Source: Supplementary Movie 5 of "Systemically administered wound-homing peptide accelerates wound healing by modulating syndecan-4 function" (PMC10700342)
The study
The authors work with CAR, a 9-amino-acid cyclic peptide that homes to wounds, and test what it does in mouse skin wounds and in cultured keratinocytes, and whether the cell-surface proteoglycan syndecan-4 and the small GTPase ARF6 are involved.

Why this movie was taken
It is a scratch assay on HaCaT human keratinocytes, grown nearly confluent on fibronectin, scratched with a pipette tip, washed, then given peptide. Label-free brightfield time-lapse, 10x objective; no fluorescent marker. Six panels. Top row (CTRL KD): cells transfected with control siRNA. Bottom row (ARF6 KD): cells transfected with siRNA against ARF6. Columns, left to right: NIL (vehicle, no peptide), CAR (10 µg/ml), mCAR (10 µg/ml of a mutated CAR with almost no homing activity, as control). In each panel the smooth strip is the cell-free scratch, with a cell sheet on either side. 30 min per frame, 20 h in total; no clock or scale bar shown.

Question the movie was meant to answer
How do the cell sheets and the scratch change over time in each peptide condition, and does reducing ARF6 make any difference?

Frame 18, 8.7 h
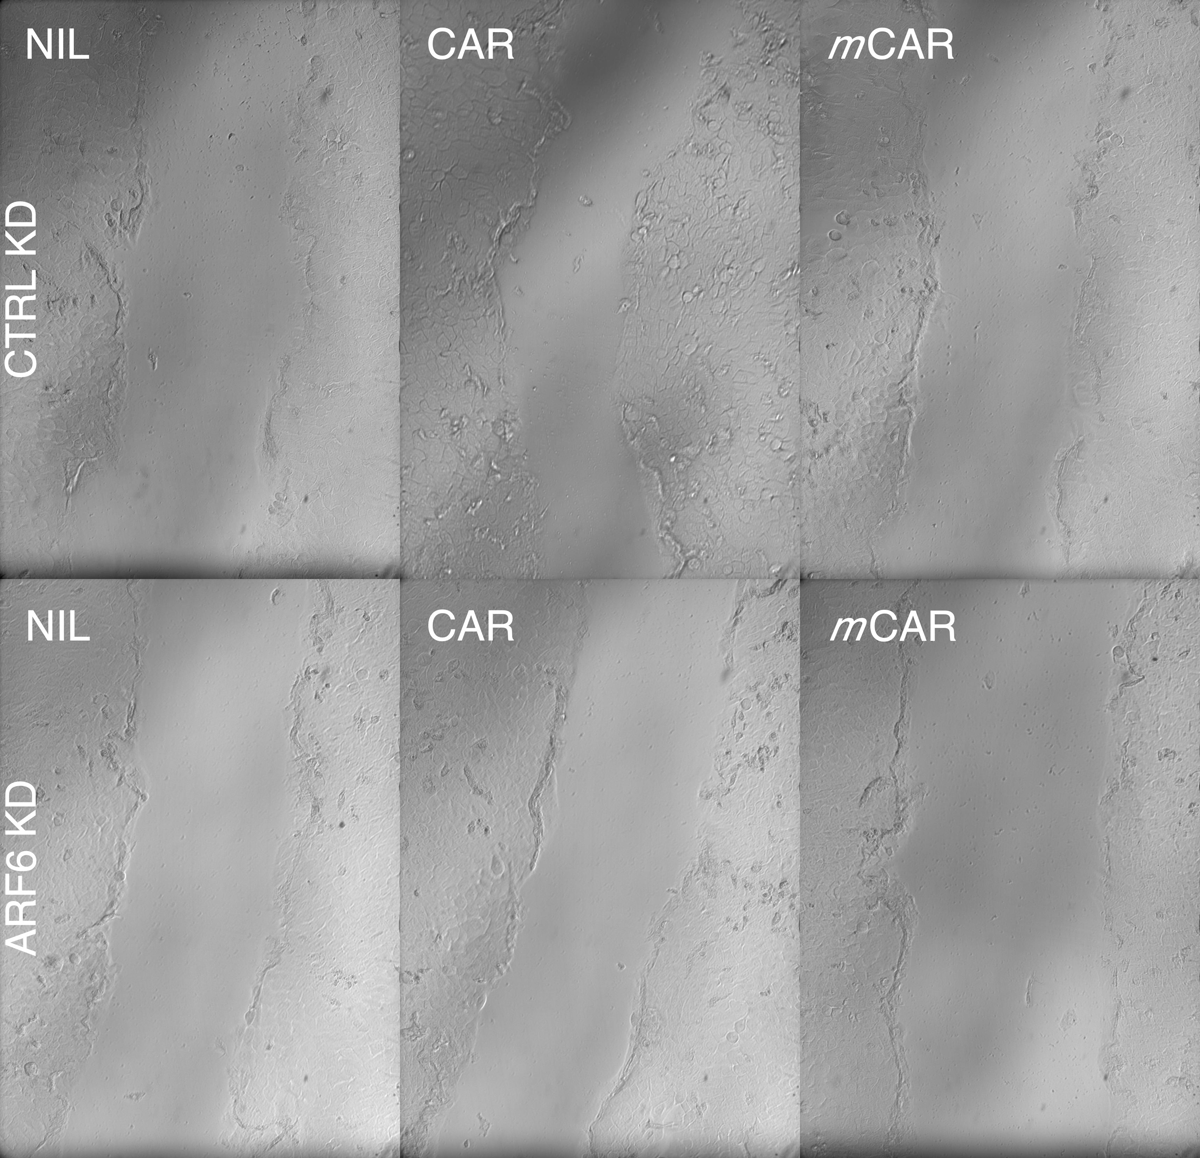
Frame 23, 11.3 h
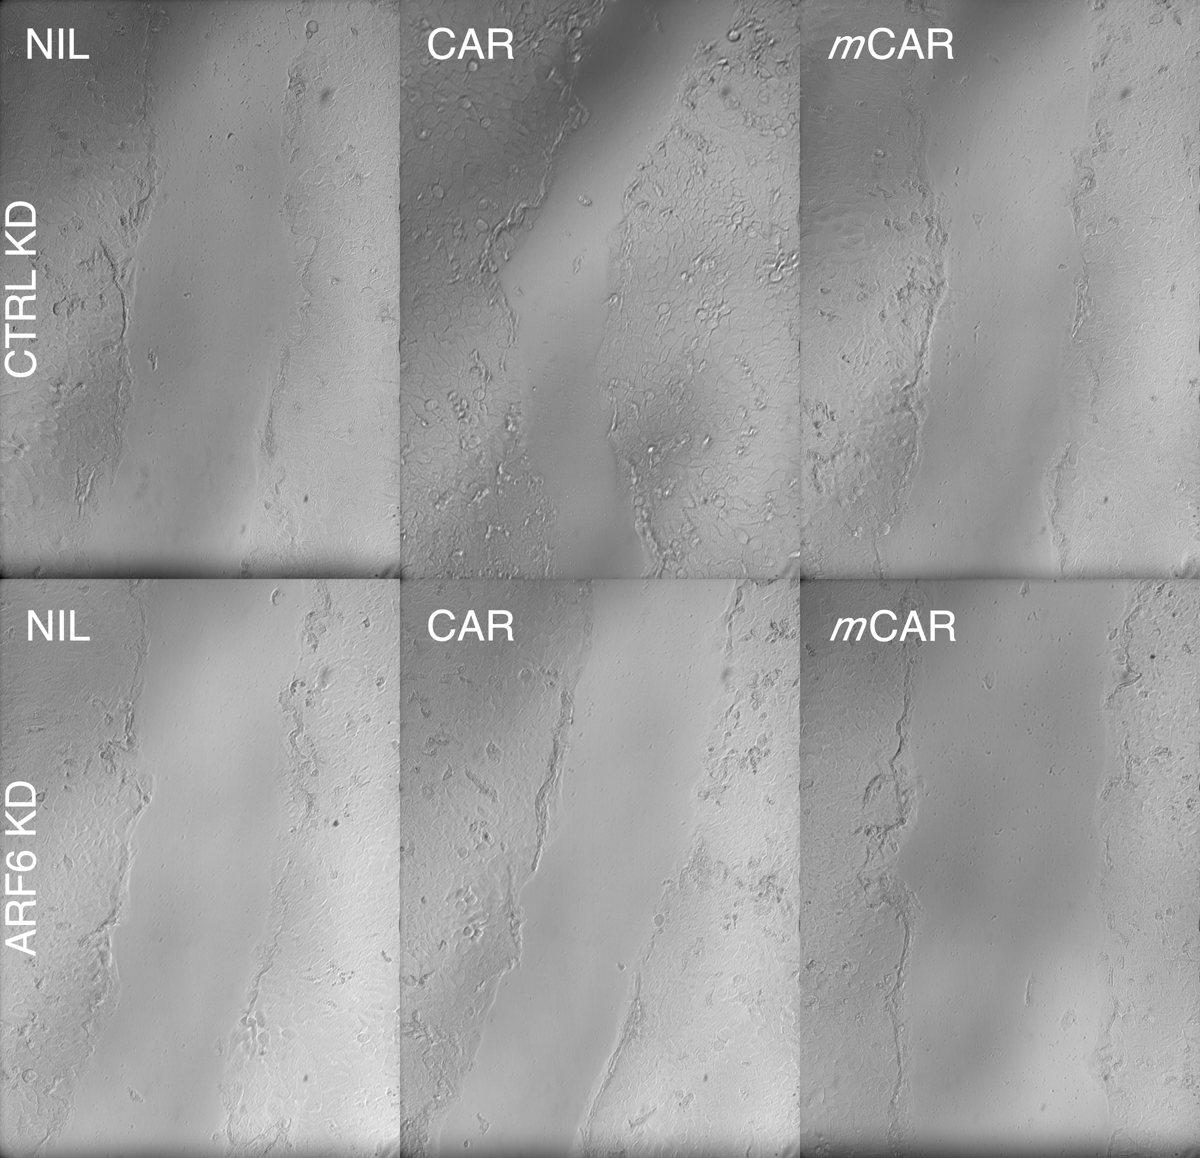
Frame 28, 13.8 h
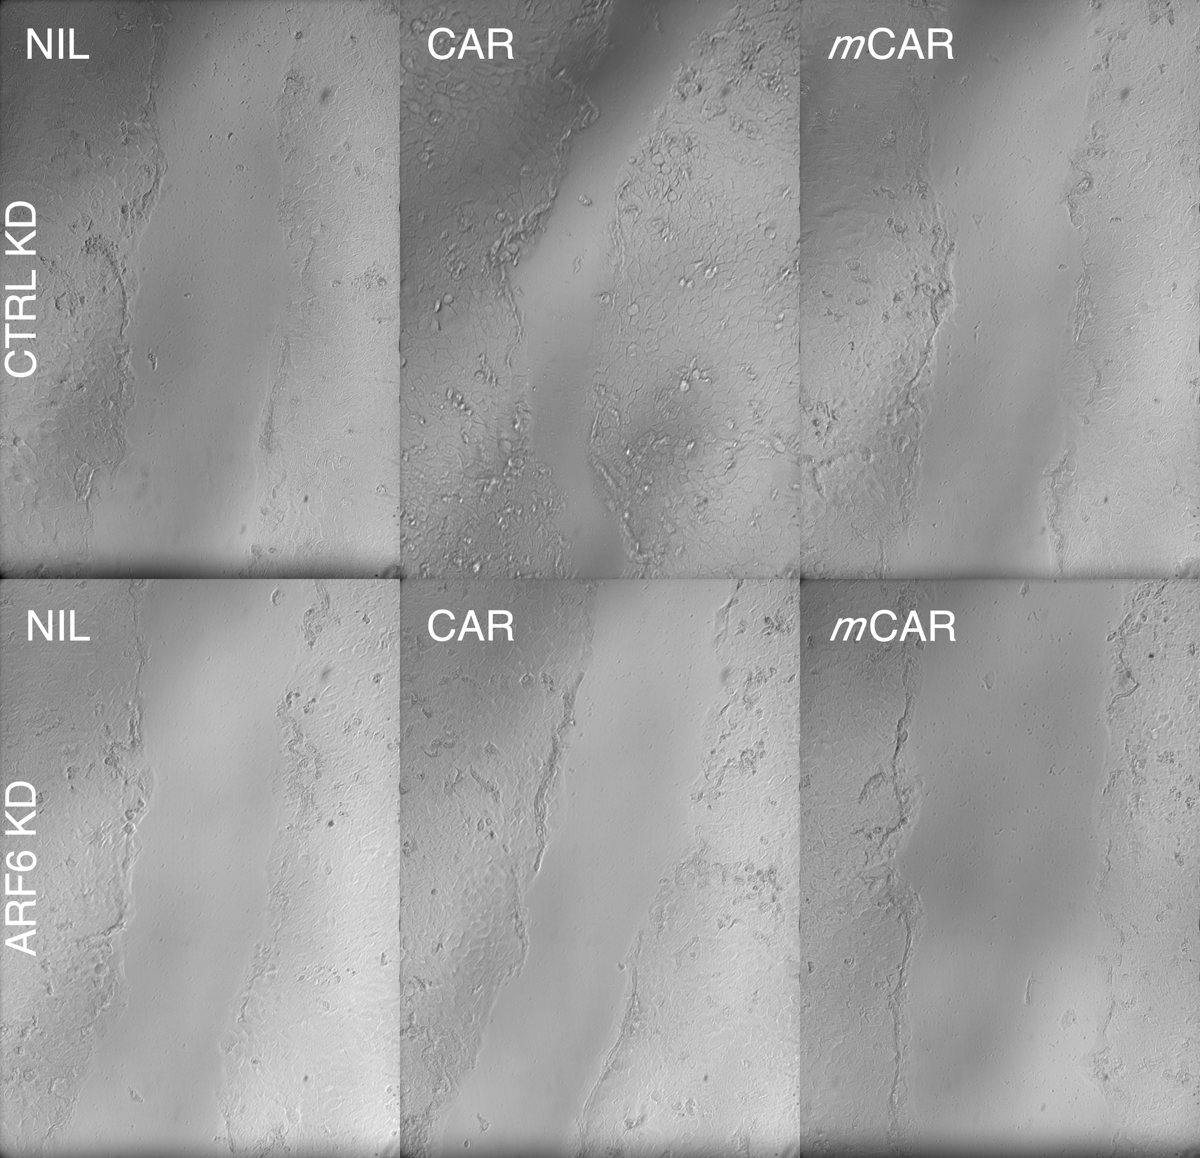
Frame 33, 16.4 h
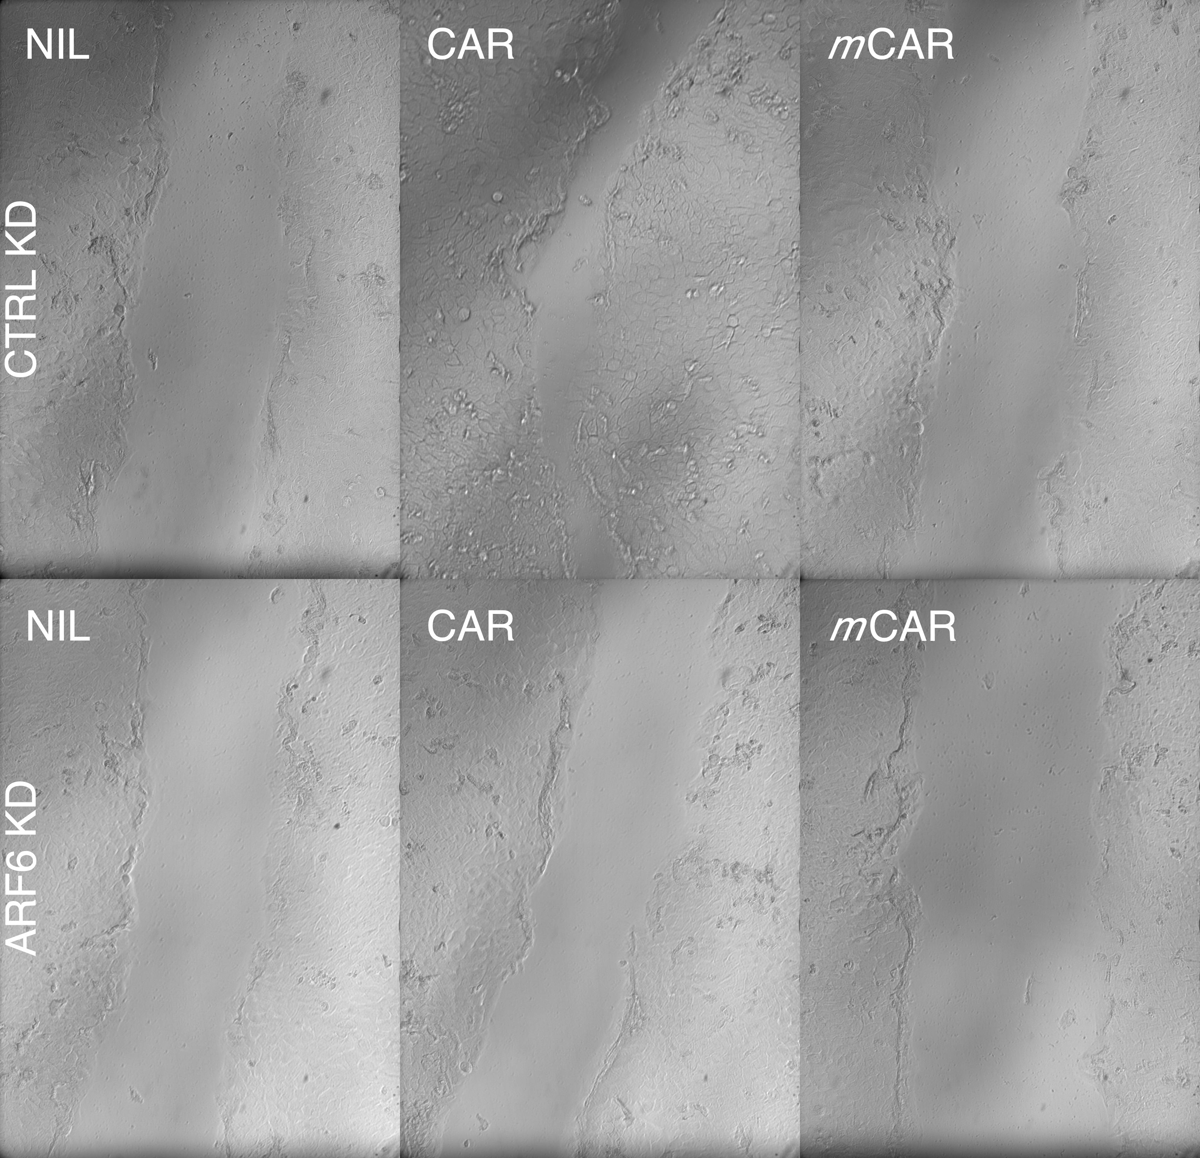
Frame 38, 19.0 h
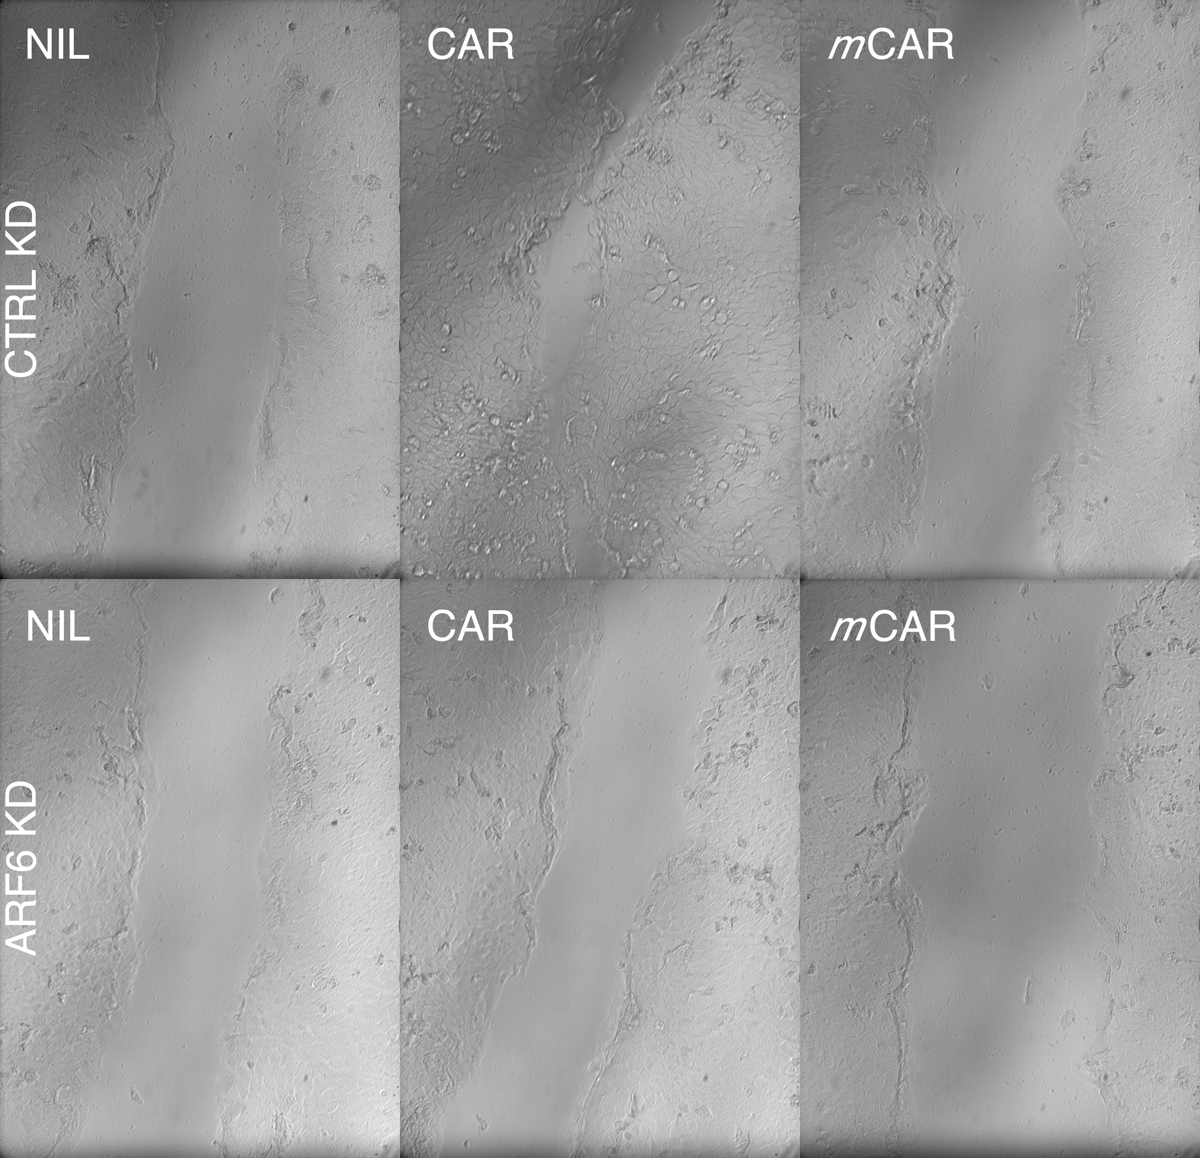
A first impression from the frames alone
CAR postpones the arrest of the sheet and does not speed its start. Seen: the control vehicle sheet nearly matches CAR up to about 8.7 h, then slows sharply and almost stops by 13.8 h with its gap still open. The CAR sheet keeps a large part of its pace until the fronts meet. Inference: CAR may act on whatever ends the migratory state, such as loss of ERK activity, adhesion maturation or exhaustion of growth factor, and not on the trigger for migration. Alternatively, uptake or signalling may take hours to build. A simple 'CAR makes keratinocytes faster' reading would miss this. There is one wound per condition, so the timing needs replicates.

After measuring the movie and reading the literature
Wound peptide helps late, not at the start
In this scratched skin-cell experiment the wound-homing peptide CAR did not make the sheets set off faster but kept them advancing hours after untreated sheets had almost stopped; the source paper already reports this early/late difference.

The first reader saw something real. In the control-siRNA row, the untreated keratinocyte sheet sets off quickly and nearly stops with the scratch open, while the CAR sheet starts no faster and keeps advancing until the scratch is almost closed. The vehicle gap narrows at 17.4 px/h in the first hours and 0.9 px/h by 12-16 h; the CAR gap at 13.3 and 10.0 px/h; the mutant peptide at 13.6 and 1.7 px/h. Both CAR margins outpace both margins of each control late. By margin position CAR keeps only about 45% of its early pace, rather than the 75% given by gap area.

The test that the interpretation needs, adding or removing CAR at different times, was not done in any movie. So postponed arrest and a late boost cannot be separated directly, and I can only ask which shape repeats.

A late CAR excess over both controls appears in 3 of 3 control experiments. Vehicle near-arrest appears in 1 of 3, this one. CAR is no faster than vehicle at the start in 2 of 3; in the SDC4 experiment's field it leads a stationary vehicle sheet by 6.0 px/h from the beginning, though it equals the mutant peptide. CAR plainly accelerates in the untransfected experiment (12.7 to 34.9 px/h), which delayed stopping alone would not give. In the SDC4 experiment it also speeds up, but vehicle gains as much, so that movie does not show a CAR-specific rise over vehicle.

With ARF6 reduced, or with one of two SDC4 siRNAs, the late excess over vehicle is within or close to zero. With the second SDC4 siRNA 2.8 px/h remains over vehicle, but none over mutant peptide. These are single fields; the paper's pooled data show no CAR effect after either knockdown.

My best explanation is a late-onset CAR action on a baseline that differs between experiments, at about 60%. Its cause is untested: the paper's ARF6 changes occur within two hours, and ERK, adhesion maturation and growth-factor loss were not examined in these migration assays.

The main point is already published in the source. Its text describes early suppression, then a surge while controls slow, and Fig. 7f,g plots early and late cell speeds for this same experiment, as Fig. 3d does for untransfected cells. What remains is a continuous closure curve and the small remark that 'surge' does not describe this field, where CAR holds or slowly loses pace. With one field per condition, that remark is not a finding.

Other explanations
1. CAR only prevents or postpones arrest (first reader). For: S5, 1 of 3 experiments, where CAR does not accelerate and vehicle nearly stops. Against: CAR accelerates strongly in S1, and vehicle does not arrest in S1 or S3. ERK, adhesion-maturation and growth-factor ideas untested. About 20%.
2. Field choice, density or baseline differences. For: one field per condition; baselines differ (S3 vehicle was stationary early and sped up late). Against: the late direction repeats in 3 of 3, and the paper pools 3-6 fields and about 50-60 cells per condition. About 10% as the whole cause, likelier for the shape of each curve.
3. Constant CAR gain over vehicle rather than a late one. For: S3 CAR minus NIL is +6.0 early and +5.6 late. Against: S5, S1, and all three mCAR comparisons. About 5%.
4. Proliferation or crowding: not tested; tracked cell speeds also rise. About 4%.
5. Segmentation artefact: first-frame dust affects NIL and mCAR, but late rates hold across thresholds and by eye. About 1%.

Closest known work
PMC10700342 (opened; source, and nearest): same cells, peptide, early/late comparison and conclusion. Left as new: only a continuous closure curve, and that this S5 field shows maintained or falling CAR pace rather than a 'surge'.
PMC11329154 (opened in passages): 2-4 h of a FAK activator gives prolonged Caco-2 wound closure with FAK/ERK active for 16-24 h; similar sustained response, different cell, drug and pathway.
PMC6764804 (opened in passages): immobilised EGF gives persistent HaCaT sheet migration via PLCγ1; concerns directional persistence, which CAR does not change.
PMC6131553 (opened in passages): EGFR-driven burst of keratinocyte sheet migration after serum; no CAR.
PMC3605578 and PMC5399375 (not opened, abstracts only): syndecan-4/Arf6 integrin recycling; keratinocyte Arf6 in skin repair.

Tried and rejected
Plain texture threshold: static dust and dark corners broke outlines; replaced by frame-difference texture. Optical flow: no output. Narrower CAR start as cause in S5: rejected at matched width. Vehicle arrest as general: rejected by S1 and S3. My earlier claims that S3 shows a CAR-specific acceleration over vehicle, and that SDC4 KD abolishes the late excess in every panel, were withdrawn after a check. Searches for late acceleration or speed decay in HaCaT scratches found nothing closer than the source.

